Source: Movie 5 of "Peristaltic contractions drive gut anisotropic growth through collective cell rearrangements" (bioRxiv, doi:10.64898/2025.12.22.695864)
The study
The authors use the caecum, a straight paired side tube of the chicken gut, to ask how gut movement and cell proliferation relate to the growth of the organ in length and width. They culture pieces of embryonic caecum with drugs and compare their movement and shape.

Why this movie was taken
It is the solvent control (DMSO, 1:1000) for companion movies with nifedipine (L-type calcium channel inhibitor) or aphidicolin (DNA polymerase inhibitor). It shows one fragment called P2, the second most proximal of 8 pieces cut from an embryonic day 10 (E10) caecum, lying freely on a glass-bottom dish at 38.5 °C. It is a single greyscale view from above through a stereomicroscope under low light; no fluorescent marker is stated. Both ends of the tube are cut; which one is proximal is not stated. Images were taken every 1 s; the printed clock runs from 00 min 00 s to 09 min 59 s. Some consecutive frames may be duplicates. No scale bar.

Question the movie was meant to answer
Does an untreated-control fragment move or change shape or brightness over ten minutes, and if so where, when and how often?

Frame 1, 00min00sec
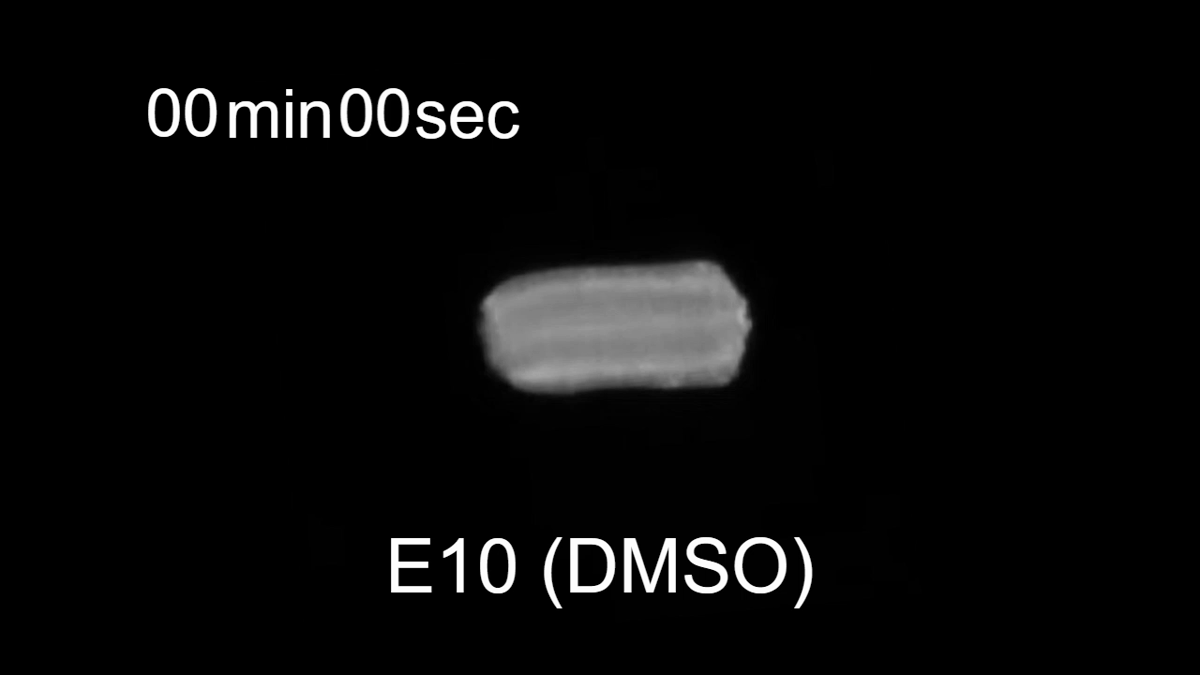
The system is a short open tube of embryonic chicken caecum: an epithelium around a central lumen, wrapped in mesenchyme in which smooth muscle is differentiating. In the chick gut, other work finds that travelling contractions appear once circular muscle forms a closed ring, at about E9 in the caecum. They depend on calcium channels and persist in tetrodotoxin, so nerve activity is not required (PMC5319669). The pace could be set by the muscle itself or by interstitial cells of Cajal, which are present by E9; in contractile organoids from chick hindgut, calcium rises in these cells before the muscle, and nifedipine stops the contractions (PMC12373395). Actomyosin in the circular muscle then squeezes the tube as a travelling ring. Cutting out P2 removes it from the rest of the organ, so any rhythm must arise within the piece. With only DMSO present, the calcium channels and DNA synthesis should both be working, and this sets the baseline for the two drugs.

At time zero the fragment holds a straight, plump shape about twice as long as wide, and its nearly parallel sides show no constriction, so no strong local contraction is under way. Lengthwise bands inside, contrasted only by how the tissue reflects or transmits light, probably mark wall layers and the lumen or its folds. The cut ends are tapered, perhaps because the severed wall has curled or tightened. One frame cannot separate relaxation from steady, uniform tone.

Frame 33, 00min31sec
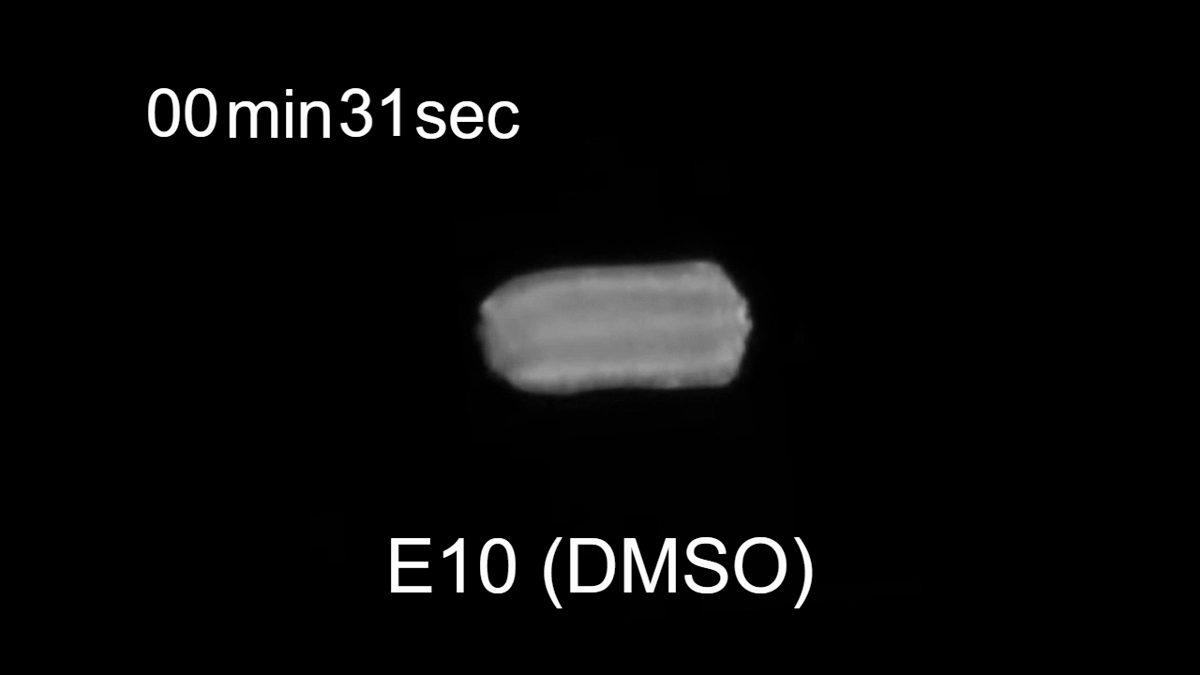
The fragment rests for most of this half-minute, then its wall probably begins to contract at one cut end. From 0 to about 27 s the outline and lengthwise bands hold still, so the muscle is either relaxed or under steady tone. Between 27 and 31 s the rounder cut end changes: one shoulder slopes in more steeply, the rim edges slightly outward, and the bands just inside it blur. The opposite, more angular end and the middle keep their shape, so the whole piece has not simply drifted.

Narrowing with slight lengthening is what a local squeeze by circular muscle would give, since the wall keeps its volume and is pushed along the axis. The banding probably fades because the wall and lumen shift or fold. Calcium entry in a few coupled muscle cells near the cut could have started it, but calcium is not imaged here. The change is small, and a slight tilt of the free end remains possible; spread along the tube would favour contraction.

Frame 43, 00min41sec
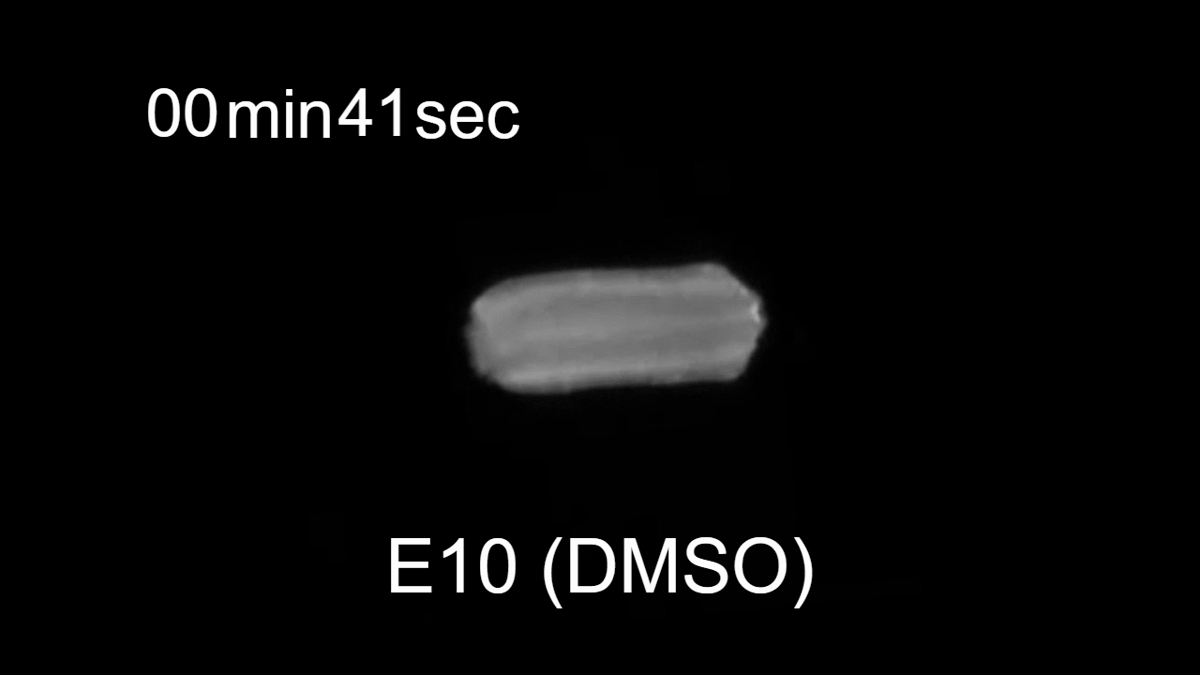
A contraction ring now travels along the fragment, from the rounder cut end to the angular one, in roughly 8-10 s. At 33 s the narrowing lies behind the rounder end, by 35 s it has moved toward the middle, and by 39 s both sides dip just short of the angular end while the rounder end has widened again. At 41 s the dip has flattened and the angular end tapers outward. This ordered spread favours the muscle contraction suspected earlier over a tilt.

The tube has lengthened by about a tenth, with both ends pushed outward, as expected if circular muscle squeezes a wall of constant volume. The interior dims as the ring passes, with a brighter zone ahead of it, probably because wall thickness and folding change, or lumen contents are displaced. Relaxation behind the front suggests each muscle cell contracts only briefly as excitation passes between coupled cells, though neither calcium nor voltage is imaged. The isolated piece can therefore start its own wave.

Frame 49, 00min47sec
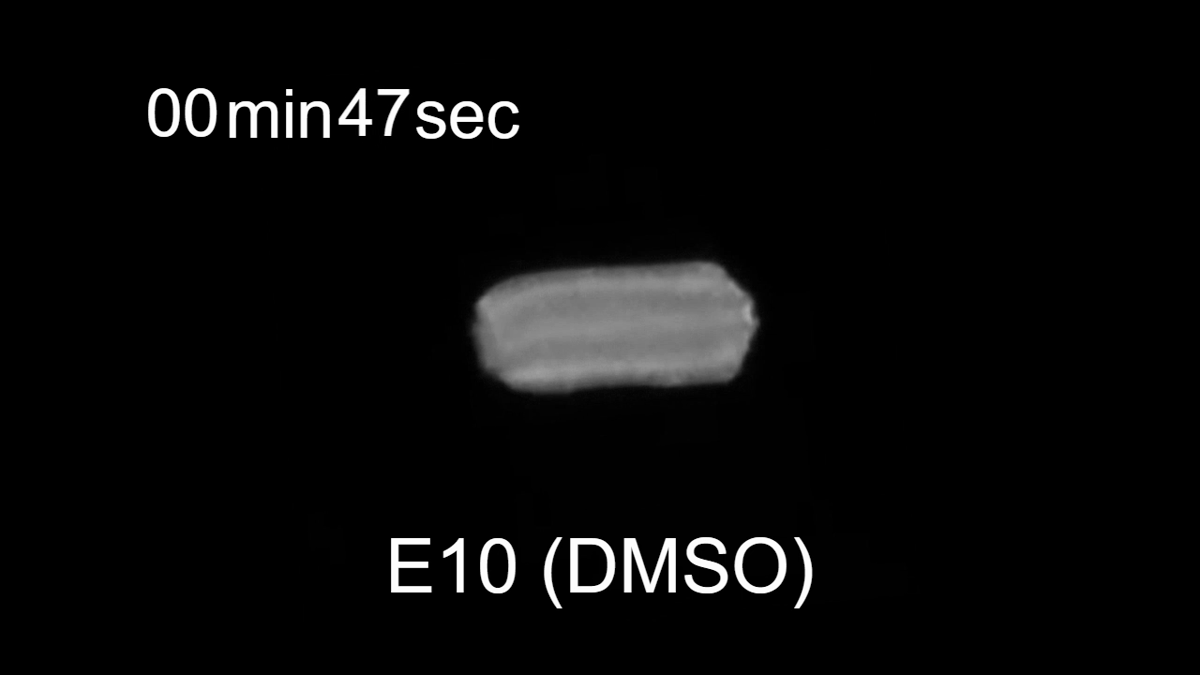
The fragment is now relaxing: the ring has left the tube at the angular end, no second ring follows, and the wall is returning toward its resting shape. Over 6 s both cut ends draw inward and the tube shortens by about 5%, roughly half of the length it had gained. The lengthwise bands become distinct again up to the angular end, where the taper is blunter, and the sides show no new dip.

Muscle cells probably stop pulling as calcium is pumped out of the cytosol and myosin is dephosphorylated, neither of which is imaged. The stretched mesenchyme, matrix and epithelium would then recoil elastically, shortening the tube as its girth recovers. Active longitudinal muscle could also shorten it, but in chick gut that layer differentiates later than the circular one, so recoil is likelier. Recovery is gradual and still incomplete, outlasting the ring's passage.

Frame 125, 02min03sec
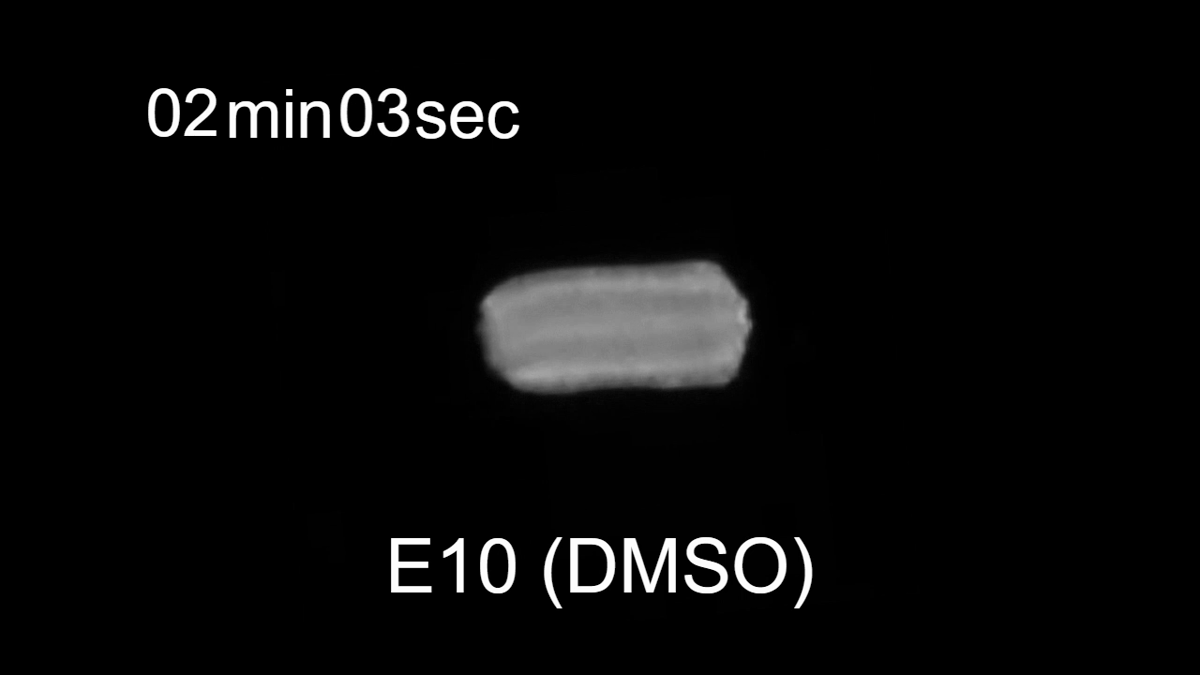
The fragment finishes relaxing and then rests, with no second ring for over a minute. It shortens by a further 4% or so, a little under half of that by 59 s and about two thirds by 1:11, and then ever more slowly, until less than 1% of its length is still to be recovered. Both cut ends draw in, while the sides stay nearly parallel and the lengthwise bands stay distinct. A quick recoil followed by a slow approach to rest suggests a viscoelastic wall: the elastic return of matrix and cells is probably damped by fluid movement and tissue friction. Slowly fading muscle tone could give the same curve. In chick gut at E9, blocking calcium entry with cobalt makes the tube wider and shorter (PMC5319669), so circular tone can hold a gut long.

The long quiet phase means this piece fires intermittently, with at least 90 s between the start of the first wave and any next one. Recovery of ion channels and refilling of calcium stores usually take less time than this, so the limit is probably how rarely a pacemaking group of cells, muscle or interstitial cells of Cajal, reaches threshold. A wave like the first, with its slow recovery, would be hard to miss, though a weak local twitch could pass unnoticed.

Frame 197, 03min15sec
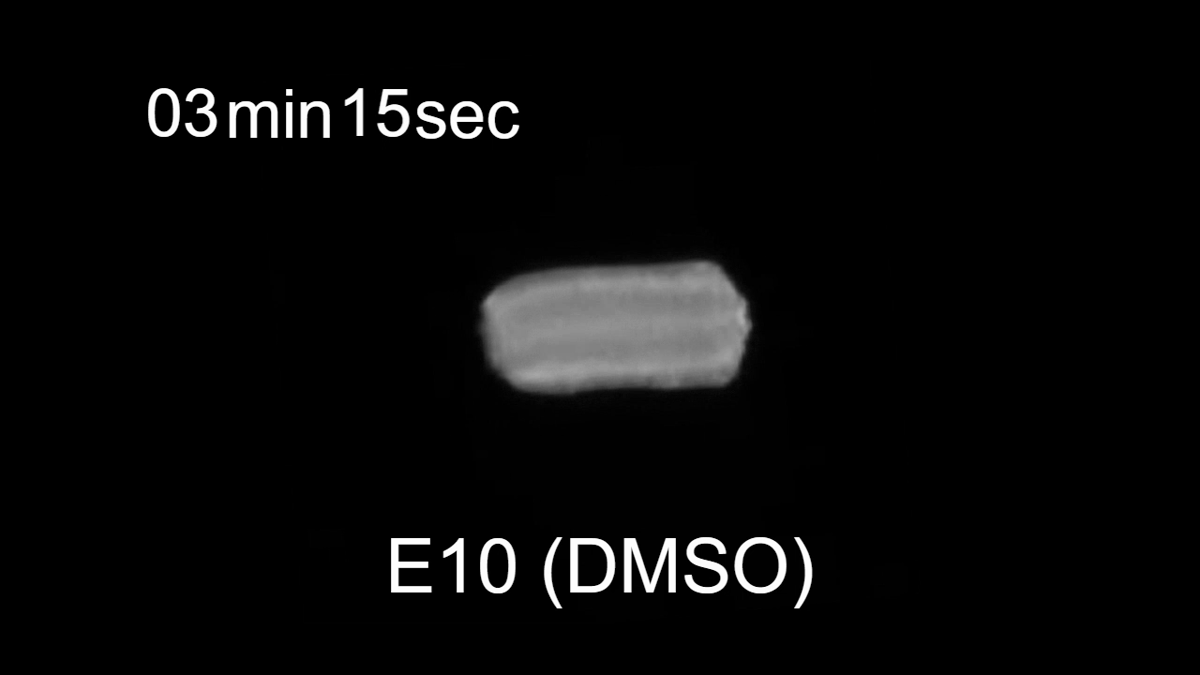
The fragment stays at rest for these 72 s, with no new contraction ring. Both sides keep their contour, the lengthwise bands stay sharp from end to end, and the cut ends hold their shape. The rounder end draws in by 1% of the tube's length at most, too little to tell residual recoil from slight settling of a free piece. The wall has therefore essentially reached the end of its relaxation.

The pause since the first wave began now exceeds two and a half minutes. That is far longer than the 8-10 s the wave needed to cross the piece, so conduction does not limit the rhythm. More probably, no group of muscle cells reaches threshold, perhaps because a short piece contains few pacemaking cells, or because cutting or warming had helped trigger the first wave. A single event cannot decide between these. A weak, brief twitch could still have been missed.

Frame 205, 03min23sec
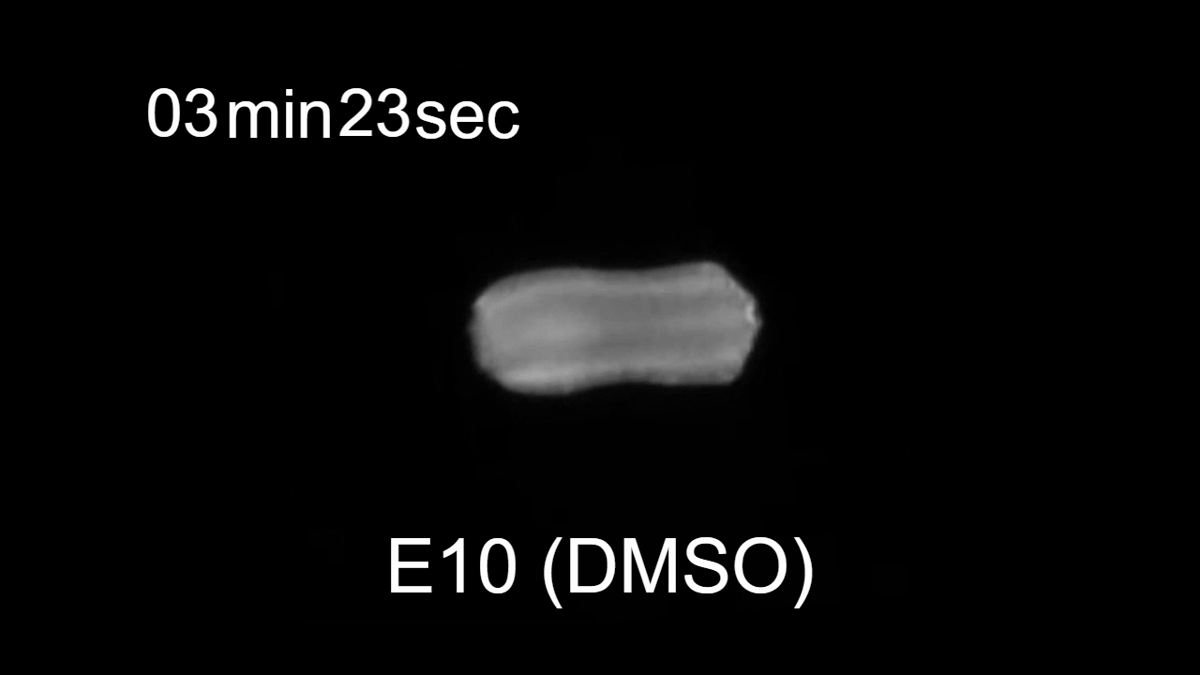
A second contraction ring now runs through the fragment, about 2 min 45 s after the first began, and in the opposite direction. It starts at the angular cut end, the one with the ragged, bright-rimmed tip, where the first ring finished. By 3:17 this end has begun to narrow, and by 3:19 the bands inside it have dimmed. By 3:23 both sides dip near the middle, just under a tenth narrower than at rest, while the wall behind the ring has begun to widen again. A brighter zone lies ahead of the ring, and the tube is about 8% longer, again consistent with circular muscle squeezing a wall of roughly constant volume.

Half the tube is crossed in roughly 5 s, so conduction speed resembles the first wave's. Recurrence weakens the idea that cutting or warming alone set off the first wave, and suggests a slow rhythm arising within the piece. The reversed direction shows that the coupled muscle conducts both ways and that cells near either cut can start a ring, so one fixed pacemaking site is unlikely. In intact E8 caeca, other work also finds that most waves spread in both directions from where they start (PMC8874353).

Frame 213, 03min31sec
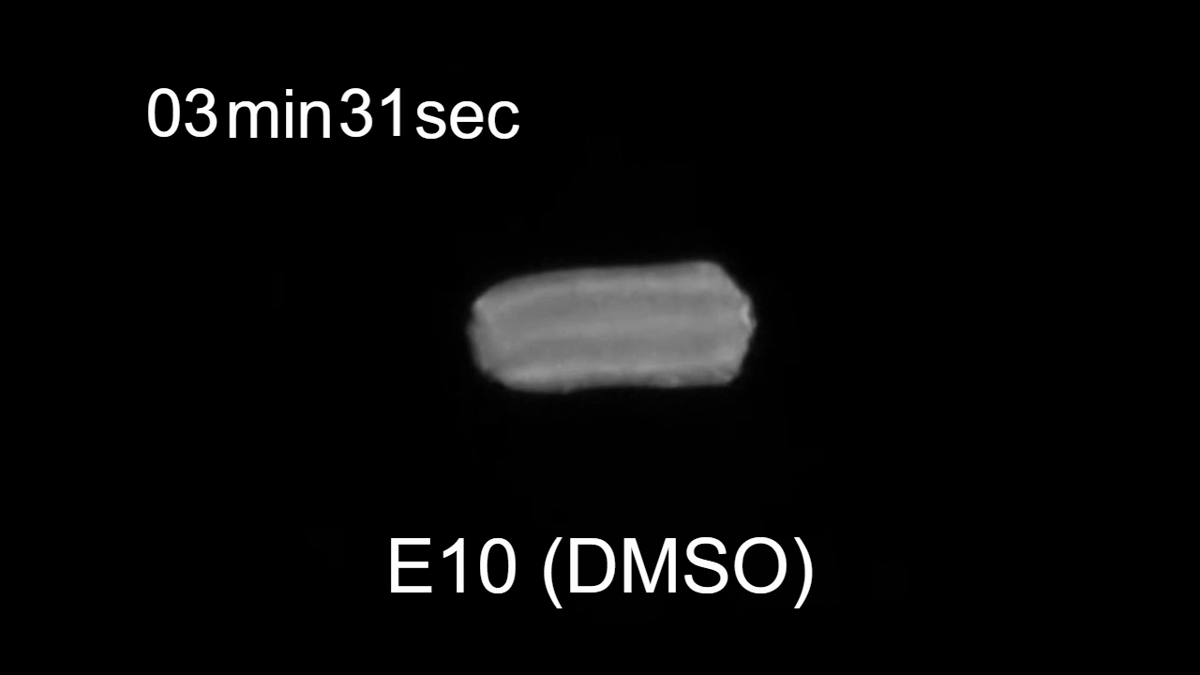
The second ring finishes crossing the fragment and leaves at the rounder cut end, opposite the ragged, bright-rimmed tip, so circular muscle along the whole piece has taken part. By 3:27 the middle has widened again and the sides taper toward the rounder end, which is pushed outward; the tube gains another 3-4% in length. By 3:31 that end has rounded out and drawn back, and the lengthwise bands are clear again nearly throughout.

The crossing takes roughly 8-12 s, close to the first wave, so coupling between muscle cells is probably much the same each time and in either direction. The end where the wave began is already drawing in slightly while the far end is still pushed out, consistent with muscle cells relaxing in the order they fired, probably as cytosolic calcium falls (not imaged). The tube has already lost about 40% of its gain but is still about 6% longer than at rest, so the squeeze ends well before the wall recovers, as after the first wave. No third ring has started.

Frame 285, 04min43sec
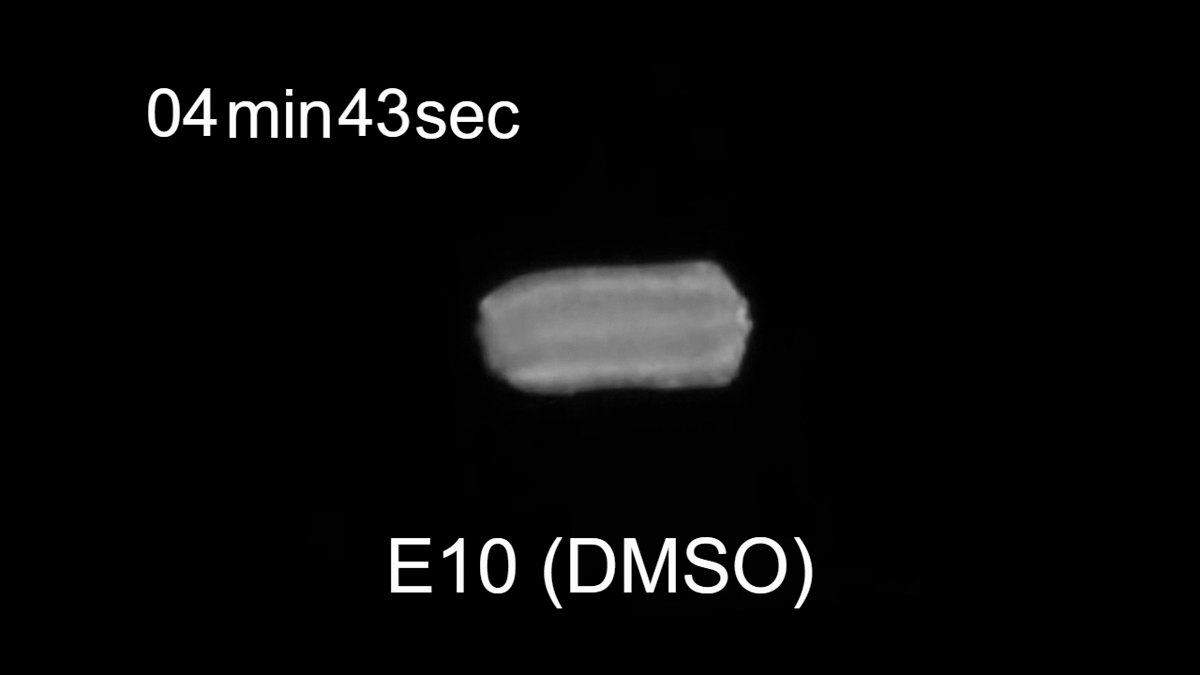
The fragment recoils from the second wave and then rests, and at the very end it starts to contract again. It shortens by 5-6%, about half of that by 3:43, and then more and more slowly up to 4:31. Most of the shortening comes from the rounder end, where the second ring left, which had been pushed out last. The fast, then slow, return repeats that after the first wave, as a viscoelastic wall with falling muscle tone would give. By 4:31 the tube is within about 1% of its length before the wave, so recovery is nearly complete.

At 4:43 one shoulder of the rounder cut end, opposite the ragged tip, slopes more steeply and the bands just inside it fade by about 5%. This matches the onset of the first wave at the same end, so a few circular muscle cells there have probably been triggered. The change is close to the limit of detection. If a ring follows, it will have started about 85 s after the second, making the rhythm irregular.

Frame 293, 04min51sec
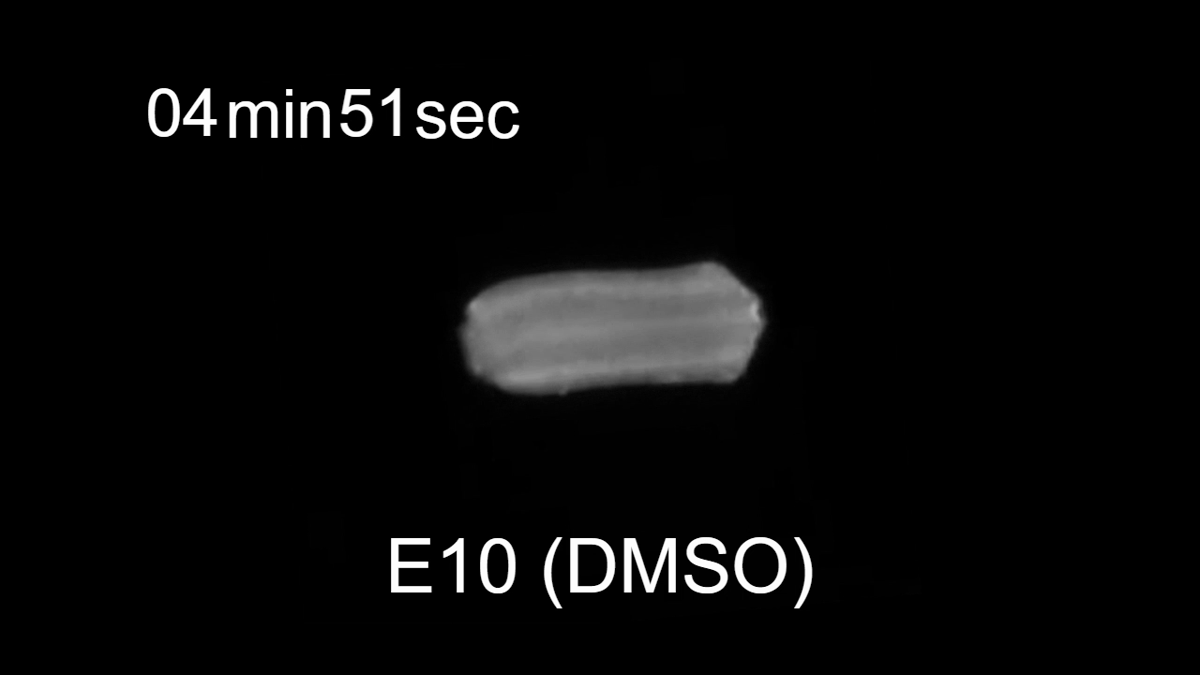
A third contraction ring is crossing the fragment, confirming that the faint change at 4:43 was its onset. It runs from the rounder cut end toward the ragged tip, opposite to the second ring and in the direction of the first. By 4:47 the wall of the starting half is narrowed and dimmed, with a brighter zone ahead; by 4:51 that half has widened again and the narrowing lies in the half near the ragged tip, up to about a tenth below the resting width. Both ends are pushed outward and the tube is roughly 11% longer, as a circular squeeze would give.

The rounder end has now led twice and the ragged end once, so the site of initiation moves within the piece, probably because whichever group of cells reaches threshold first leads. Alternation between the two ends is also possible but cannot be told from chance with three waves. The speed is close to that of the earlier waves, but the interval has halved from about 165 to 85 s, so the timing of initiation varies far more than conduction.

